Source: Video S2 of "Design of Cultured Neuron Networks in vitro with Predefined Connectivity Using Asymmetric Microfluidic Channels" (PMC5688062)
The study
The authors plate primary hippocampal neurons from embryonic (E18) mice in two chambers, called Source and Target, of a PDMS microfluidic chip. The chambers are joined by asymmetric microchannels of different shapes and sizes, and the authors test how channel shape affects neurite growth and, in other experiments, spike propagation.

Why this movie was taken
It is the example of the large "Zig-zag" design (segments 200 µm long and 160 µm wide, bottlenecks 5 µm, channel height 5 µm, whole channel about 600 µm). Label-free phase contrast, ×20 objective; no fluorescent marker. The bright outlines are the channel walls. Segments narrow towards the Target side; the side pockets are "horn" traps designed for neurites coming from the Target. By the design and the paper's related figure panels, Source is at left and Target at right; the frames carry no labels. Images were acquired every 20 min over days in culture; no clock or scale bar is visible in the frames supplied, and the exact start time is not stated.

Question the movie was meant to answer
How do neurites entering from either chamber behave in this channel, and how far do they extend over time?

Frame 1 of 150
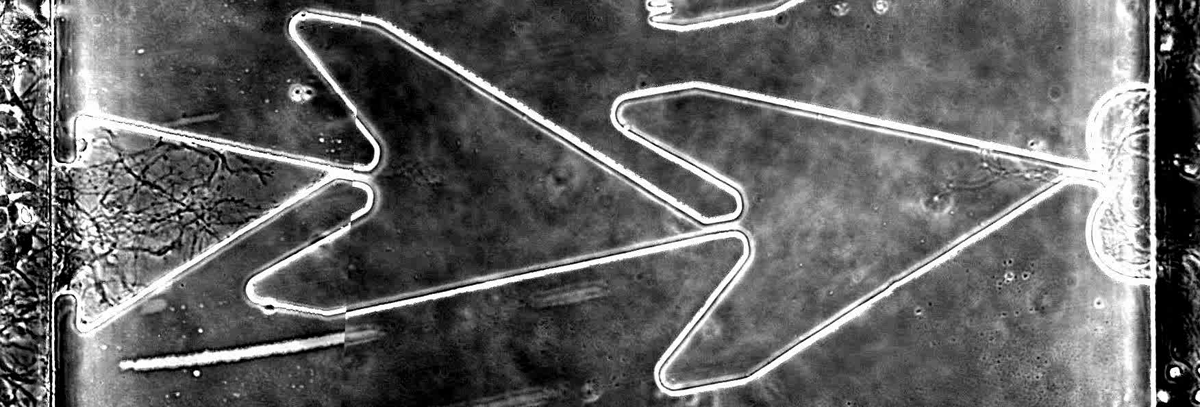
Embryonic hippocampal neurons have settled in the two chambers and are sending neurites into the channel that joins them. Each neurite is led by a growth cone, whose actin-rich edge probes the surface while microtubules extend behind it. The 5 µm ceiling should keep most cell bodies out while admitting these thin processes. In other work, confined axons tend to follow walls and resist sharp bends, so a tapering segment should funnel Source neurites through its bottleneck, while neurites coming from the Target should be led along the walls into the horn pockets. The movie tests whether shape alone can make growth one-sided.

Growth is already well under way, so this is not the moment of plating. Source neurites have branched into a dense mesh across the first segment, and a few faint processes seem to have passed its bottleneck into the second. Target neurites fill the rounded recesses at their entrance, and a small, loose group has come through the narrow opening into the last segment, near its upper wall. The middle of the channel and the horns look empty, so the two populations have not visibly met. Phase contrast cannot separate axons from dendrites, but the farthest processes are probably axons.

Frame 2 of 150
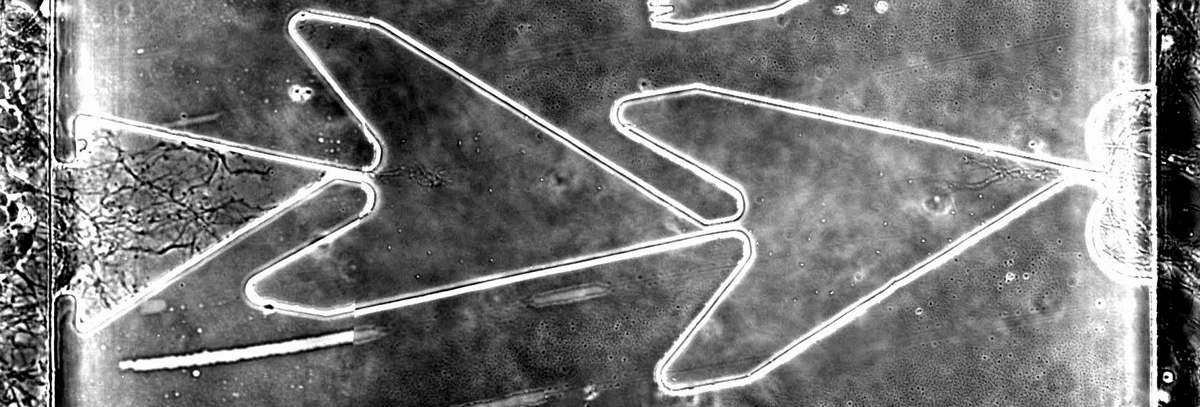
Neurites from both sides hold their positions, with no advance that can be separated from a change in focus. The sharper focus does firm up one earlier reading: Source neurites have indeed passed the first bottleneck, and they now resolve as a short, branched tuft just inside the second segment. It reaches about as far as the faint traces did before. The Target neurites in the last segment also resolve into separate branches, still close to their narrow entrance.

The lack of clear progress fits the pace of growth. In other cultures, hippocampal axons typically extend by roughly ten to a few tens of micrometres per hour, with frequent pauses and retractions, so one 20 min interval would add only a small fraction of a 200 µm segment. The growth cones are probably still probing and remodelling their actin edges, but that is too fine to follow here. The middle of the channel and the horns remain apparently empty.

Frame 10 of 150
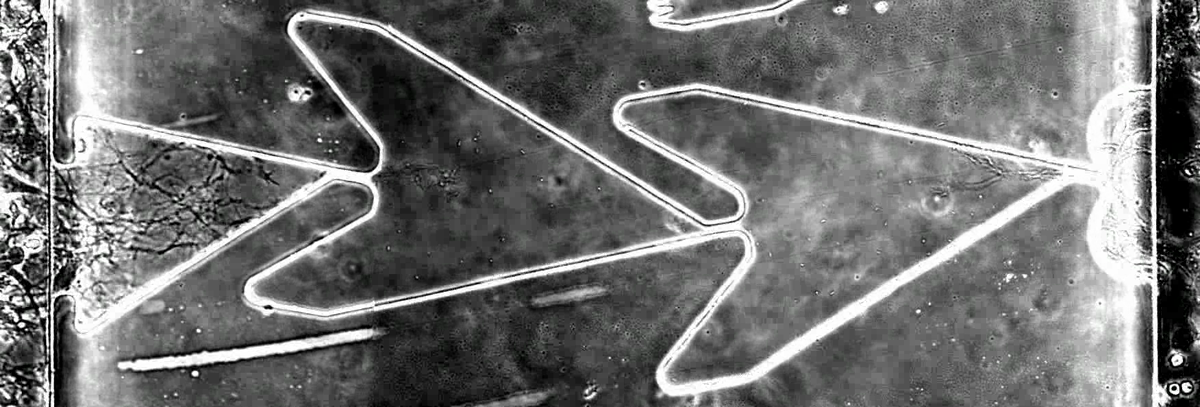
The neurites remodel more than they advance over these roughly 2 h 40 min. In the first segment, the main Source branches keep their layout while finer ones between them shift, and a process crossing from the chamber into the entrance becomes more distinct. This fits growth cones extending and withdrawing on an established network, with neighbouring neurites perhaps beginning to bundle; the softer image makes it unsafe to read fainter strands as lost.

Past the bottleneck, the Source tuft changes shape and its tip lies, at most, some ten micrometres farther on. The Target group stays near its opening, its branches rearranged and perhaps slightly more extended. Both gains fall well below sustained axon growth in other cultures, so the leading growth cones are probably pausing and retracting often.

In the Source chamber, a rounded phase-bright cell moves along the channel-side edge and changes shape, but does not enter. Its identity is uncertain without a marker.

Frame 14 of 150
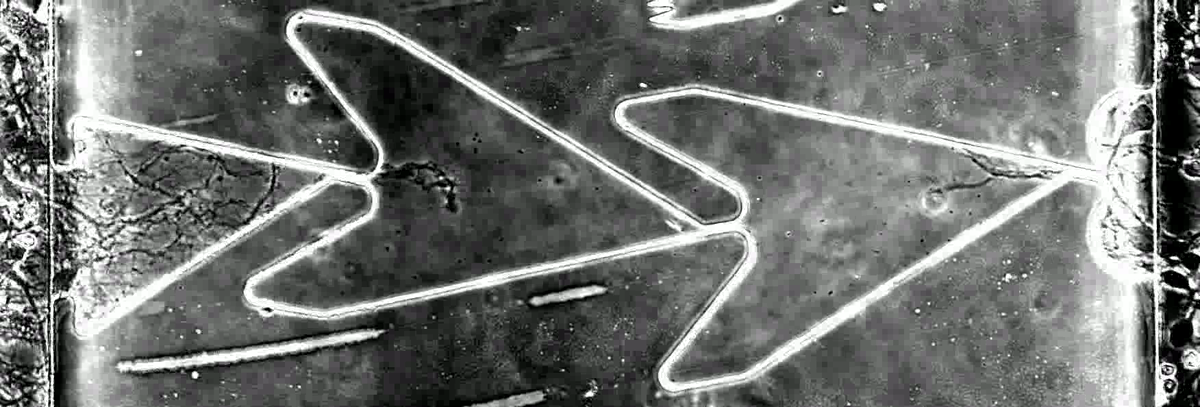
The neurites mostly hold their ground over these 80 min, and their apparent thickening into solid dark strands comes from focus rather than bundling. It arrives in a single step, when a pale, double-edged Target branch becomes one dark line along the same course, while the Source cells and mesh rearrange little more than over any other 20 min. The strands now distinct across the Target recess, and the thick processes between rounded cells behind it, may therefore simply have come into focus. In other cultures, axon shafts zip together when their adhesion outweighs their tension (PMC5478281); that may be under way here, but this step does not show it.

One Target branch still keeps to the upper wall, and the one in open floor gains about 10 µm at most. Past the first bottleneck, the Source tuft hooks toward the lower wall, its tip shifting by less than about 10 µm. In the first segment, a process across the tapering end becomes distinct, then bows outward within 20 min, probably as adhesion and tension shift. The horns remain apparently empty.

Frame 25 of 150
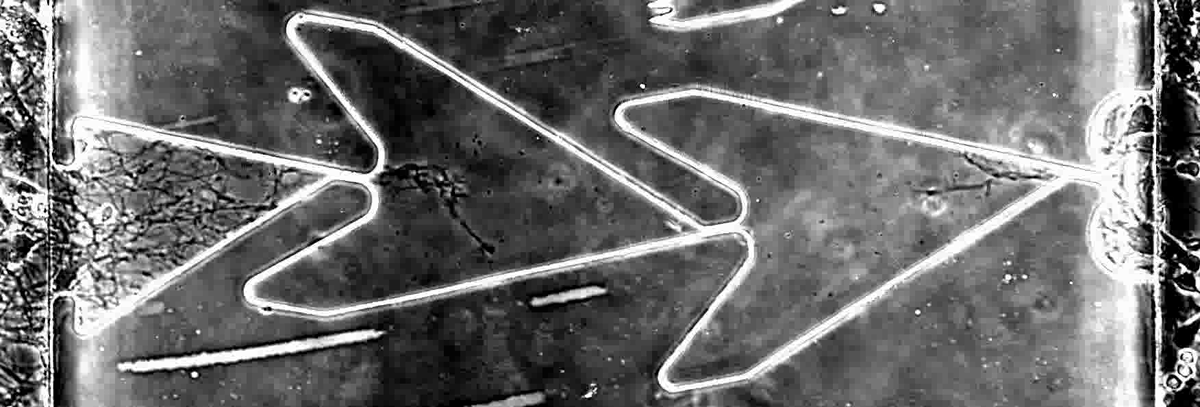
A leading Source neurite has switched from pausing to sustained growth. Its hooked tip past the first bottleneck stayed nearly still at first, then straightened and ran diagonally, gaining about 35 to 40 µm, mostly in the last 80 min. The final 40 min alone gives roughly 30 µm/h, within the axonal range known from other cultures. Microtubules probably invaded and stabilised the growth cone after a stretch of probing. It is crossing open floor toward the lower wall, so the channel walls are not guiding this stretch.

Behind it, Source neurites thicken the first-segment mesh and extend more strands into its tapering end, where the bowed process no longer stands out. That favours continued ingrowth and branching over the simple consolidation suggested earlier. A rounded body about 10 µm across becomes distinct in the mesh; it could be a squeezed cell or a swelling.

The Target group gains perhaps 10 µm, and the horns still look empty.

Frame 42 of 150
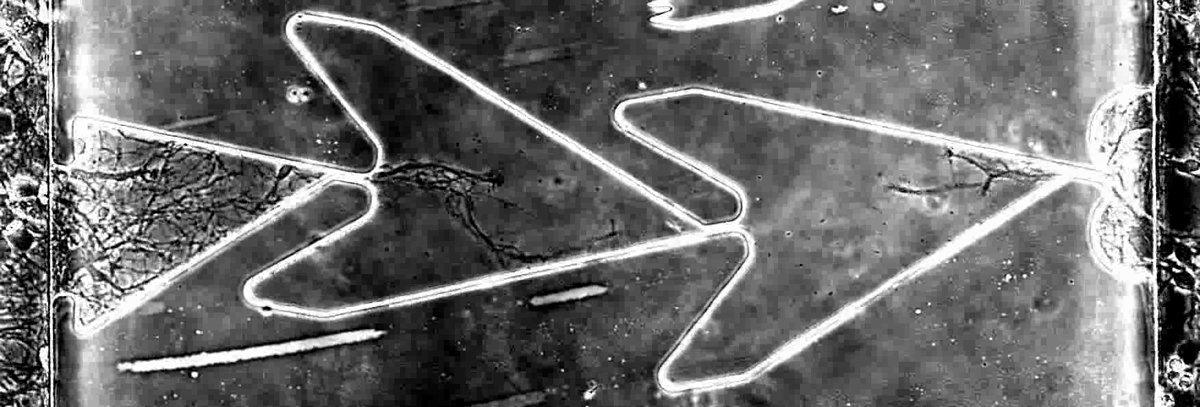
The leading Source neurite has reached the lower wall and turned along it toward the second bottleneck, the first clear sign of the guidance this taper was built for. Its tip made little net progress for nearly 4 h, then gained roughly 60 µm in the last 2 h. At about 30 µm/h, this repeats the earlier pause-then-run pattern. When a growth cone meets a wall, adhesion and actin protrusion are probably favoured along it, and the stiff microtubule bundle behind resists a sharp turn back. The tip now lies slightly off the wall, so contact is not continuous, with about 60 µm left to the bottleneck.

Behind it, the shaft looks thicker, perhaps as followers bundle along the pioneer, and a second Source branch has advanced 20 to 25 µm across open floor.

Target neurites fork more distinctly but gain only about 15 µm in 5 h 40 min. Their tips remain in open floor, so the horns, still apparently empty, have not yet been tested.

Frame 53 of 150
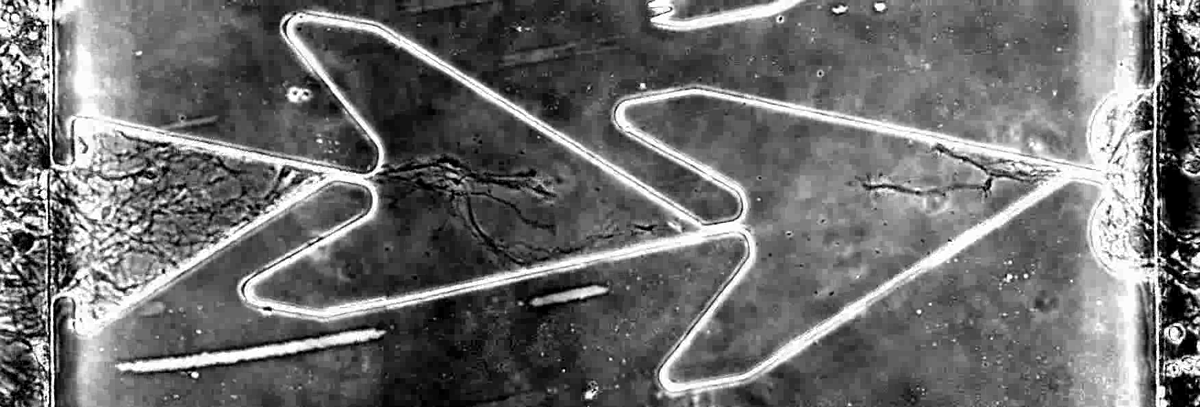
More Source neurites are now advancing through the second segment, but only the leader is heading for the second bottleneck along the lower wall. It adds about 20 to 25 µm in 3 h 40 min, more than half of it in the first 80 min. That is under 10 µm/h, far slower than its earlier run. Its growth cone remains distinct, roughly 10 µm off the wall and some 30 µm short of the bottleneck, so the wall sets its general course without continuous contact. It is probably alternating short advances with probing. Dark segments appear along the path behind it, perhaps followers using its shaft.

The upper Source branches gain roughly 30 µm over open floor, mostly in the first half of the interval. A third branch spreads diagonally below them. Neighbours may offer adhesive support, but the spread shows that neurites away from a wall are not yet being funnelled.

The longest Target branch extends steadily by about 15 µm across open floor, while its stem coarsens, consistent with followers bundling along it. Another branch hugs the upper wall with little gain, so the horns remain untested. Rounded cells shift within the Target chamber without entering the channel.

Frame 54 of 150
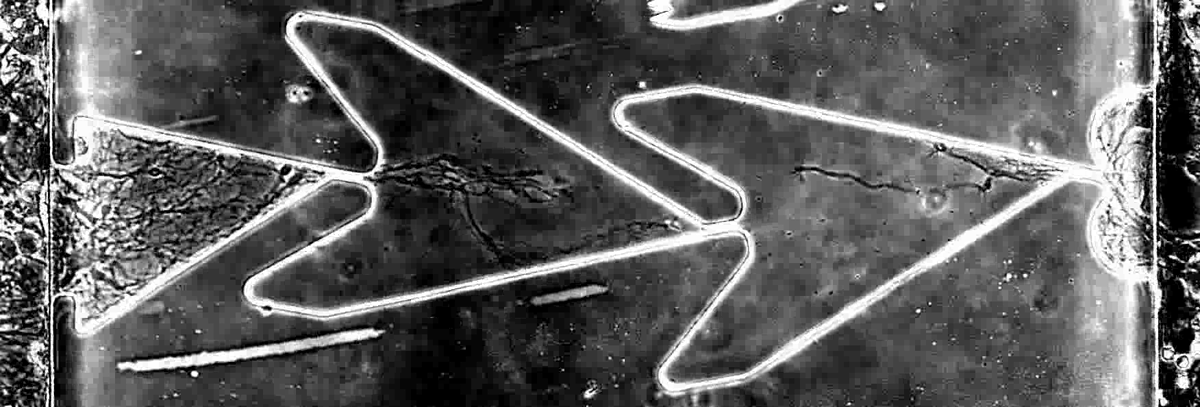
The longest Target neurite has reached far across the last segment, gaining about 40 µm over open floor. Over one 20 min interval that would exceed 100 µm/h, well above the roughly 20 µm/h of a growth phase in other hippocampal cultures (PMC4061854). The cells in the Source chamber and the first-segment mesh are also rearranged all at once, as much as they normally change over a few hours, so a recording gap is more likely than a burst, and no rate should be read from this step.

The Target shaft stays continuous and ends in a small, spread growth cone, consistent with microtubule-supported extension. It now lies roughly 40 µm from the second bottleneck, off the walls, so it has neither been captured by a horn nor led there.

On the Source side, the upper branches gain about 10 µm and form a looser, looped network. The third, diagonal branch is no longer distinct; it may have retracted or joined its neighbours. The leader gains some 10 to 20 µm and now has several strands beside it, probably followers. It has not visibly passed the bottleneck, so the two populations remain apart.

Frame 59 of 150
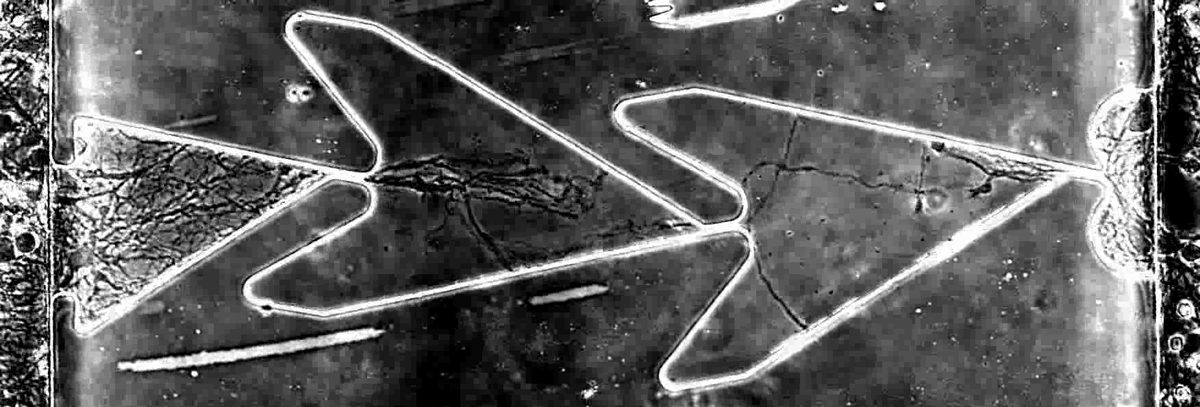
The second bottleneck has become the likely meeting point of the two populations. The longest Target neurite gains roughly 40 µm, most of it in the first 40 min at more than 50 µm/h, a true run because the tip can be followed. It curves to the rounded corner beside this opening, bypassing the upper horn's mouth, and stops there.

Two new processes then leave the opening. One spans about 55 µm to the lower wall of the last segment. The other, fainter, rises about 65 µm to the upper wall and crosses the Target shaft, so the two populations may already touch. Both are probably Source neurites that have emerged, which would be the first passage through both bottlenecks, but phase contrast cannot show their origin or any synapse. The Target shaft looks thinner and beaded after this, and a Target side branch crosses it nearer the Target entrance.

In the second segment, upper Source branches gain about 15 µm and thicken. The new processes appear in one step in which the Source cells and mesh also rearrange, so a recording gap is likely there. Neither horn visibly holds a captured neurite.

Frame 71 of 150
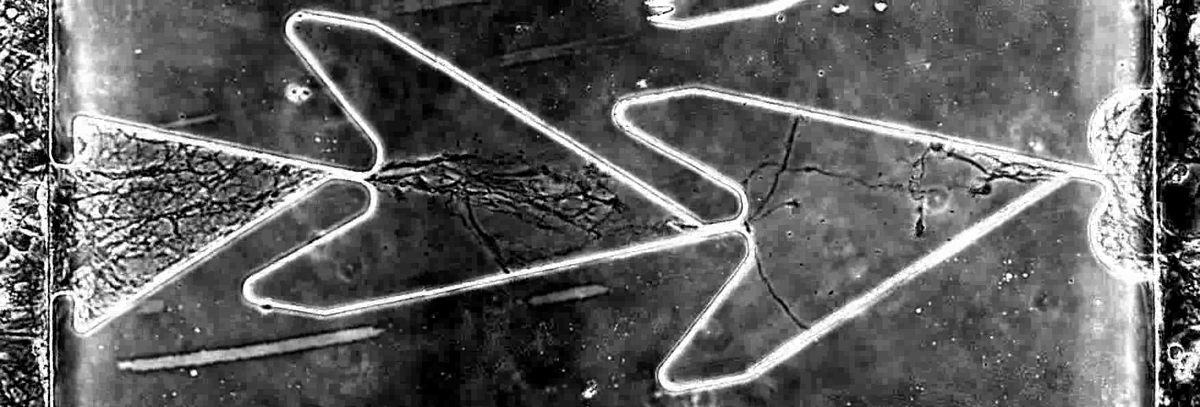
The second bottleneck is becoming a busier junction, with processes fanning out on its Target-facing side. The strand from this opening to the upper wall thickens, probably as followers bundle along it. A new short process also leaves the opening; it grows to about 25 µm in roughly 2 h, and its swollen tip then stays nearly still. Source growth through the bottleneck would explain both, though a rerouted Target neurite remains possible. The Target shaft stays thin but continuous where it crosses the thickened strand. The process to the lower wall keeps its position, perhaps stabilised by wall contact.

In the second segment, the upper Source branches hold their looped ends, then open into a fan and gain about 20 µm toward the bottleneck. Their growth cones probably leave the loops and resume extension, closing in on the opening as the walls converge.

Nearer the Target entrance, a side branch lengthens by about 12 to 15 µm and ends in a dark swelling, either a growth cone or a retraction bulb. The horns remain apparently empty.

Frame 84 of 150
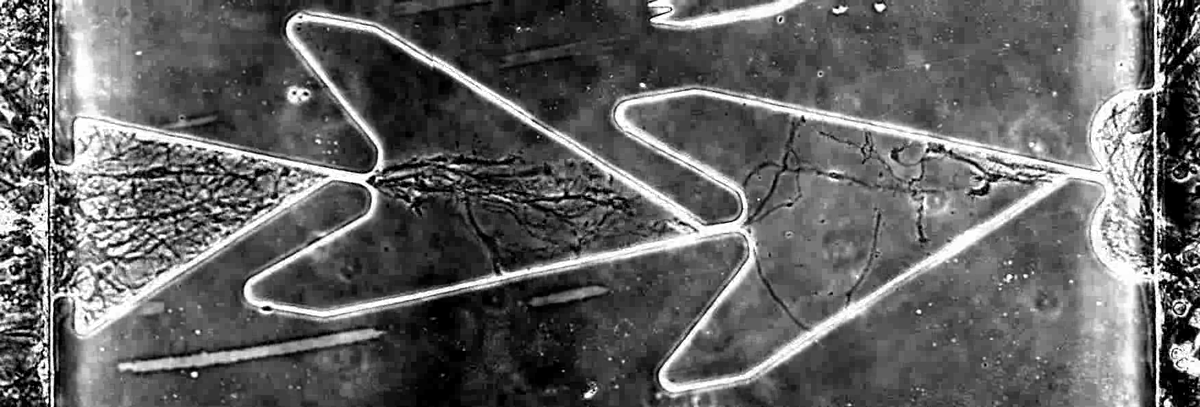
A neurite is probably turning off the lower wall of the last segment and heading back into open floor. Early in these 4 h 20 min a tip emerges from that wall, a little toward the Target from where the process leaving the second bottleneck made contact. It grows to roughly 55 µm within about 2.5 h, some 20 µm/h, then stalls. If it continues that process, its growth cone followed the wall for about 30 µm before losing contact, so wall guidance is incomplete. The wall's halo hides the join, so a Target neurite running along it remains possible.

In the second segment, the upper Source branches thicken but gain 10 µm at most. Their growth cones remain roughly 40 µm short of the second bottleneck, probably pausing.

Near the upper wall, a fine Target branch grows about 40 µm in under 3 h toward the top of the strand from the bottleneck and ends within 10 µm of it. The short process beside the bottleneck bends up to the Target shaft, and a swelling slides about 15 µm along that shaft toward the Target. The populations probably overlap here, which makes contact possible but shows no synapse. The horns still look empty.

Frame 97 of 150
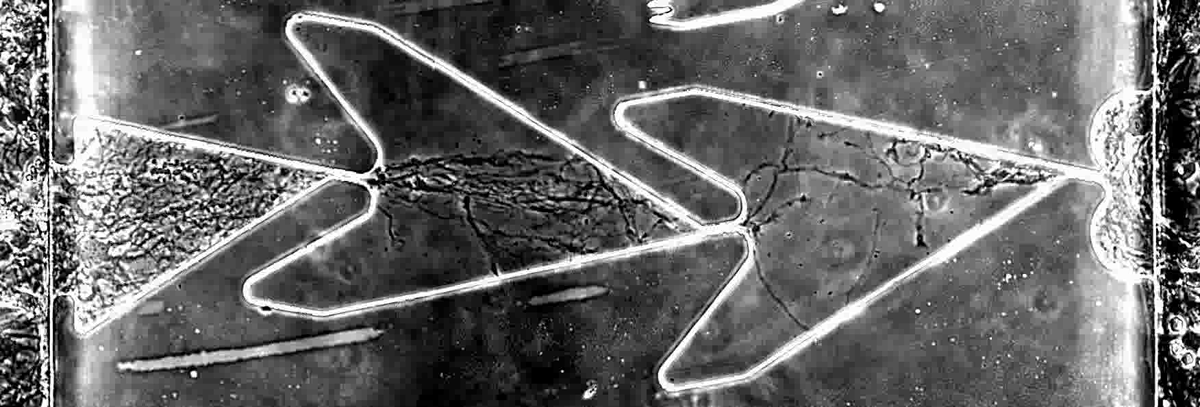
The Source neurites are now reaching the second bottleneck as a bundle. The upper branches hold their growth cones 30 to 40 µm short for more than an hour, then a process runs along the converging upper wall to the opening, some 30 µm in about 40 min. That is about twice the growth-phase rate known from other hippocampal cultures (PMC4061854), so it may have joined neurites already lying there. Here the taper does concentrate them, but some strands still cross steeply to the lower wall, and a new branch about 30 µm long bends from the first bottleneck toward the lower horn's mouth.

In the last segment, the fine Target branch closes its gap to the strand from the bottleneck within the first 20 min. This adds a second link to the Target shaft that already crosses that strand and now darkens. Neurites that meet often adhere and follow one another, so these links may carry growth both ways; they do not show a synapse. The process to the lower wall and the one rising from it look thinner and advance no further.

The last step also rearranges the chambers and mesh, so a recording gap is likely there. The horns still look empty.

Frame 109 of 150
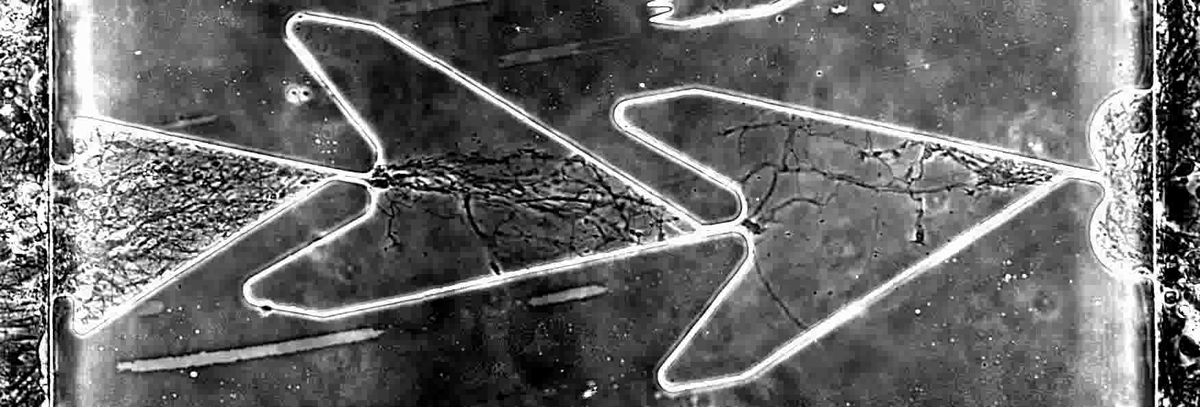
A horn is being tested for the first time: a neurite now grows along the upper wall of the last segment, away from the Target, and into the mouth of the upper horn. It leaves the place where the looped strand meets that wall and gains roughly 25 to 30 µm in the first 80 min, about 20 µm/h, then only another 15 µm. In the mouth it forks, and one branch crosses about 25 µm to the horn's inner wall within roughly 100 min, then thins. The growth cone was probably guided by the wall and slowed to probe. This is the path the horn was designed to offer Target neurites, but the tip is only at the mouth, not trapped. Its origin is uncertain, because it branches from a strand where both populations probably mix.

The short process from the second bottleneck lengthens by about 15 µm and meets a fine side branch of the Target shaft. In the second segment, Source neurites form darker, coarser bundles that reach the bottleneck. The neurite rising from the lower wall keeps its course but grows fainter. Rounded cells shift along the Target chamber edge without entering.

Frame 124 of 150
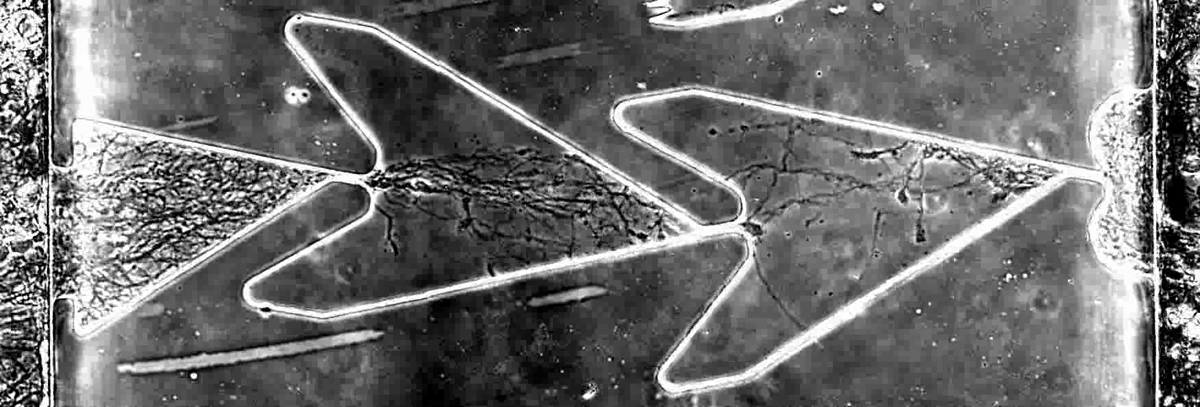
A growth cone from the second bottleneck side now runs to the Target shaft, the clearest growth toward the Target so far. For the first 3 h a dark cone creeps along the process that already leaves the opening; then it advances about 45 µm in 1 h, first along that process and then past it, and merges with the shaft. It is probably a Source follower using an earlier neurite as its track.

Elsewhere neurites are lost. In the second segment, the strand that ran steeply to the lower wall thins and then loses its span in the last hour, leaving an upper stub and a dark remnant at the wall, so wall contact alone did not stabilise it. It probably detached or retracted. The neurite in the upper horn's mouth gains under 10 µm, then breaks into beads behind a dark tip. It has stalled and may be degenerating; it is not yet trapped. The end of the Target shaft now meets the horn's inner wall about 10 µm inside the mouth.

A dark body slides about 12 µm down a Target branch and rounds up below the shaft; it could be a growth cone, a retraction bulb or a squeezed cell. The neurite rising from the lower wall regains contrast on its old course.

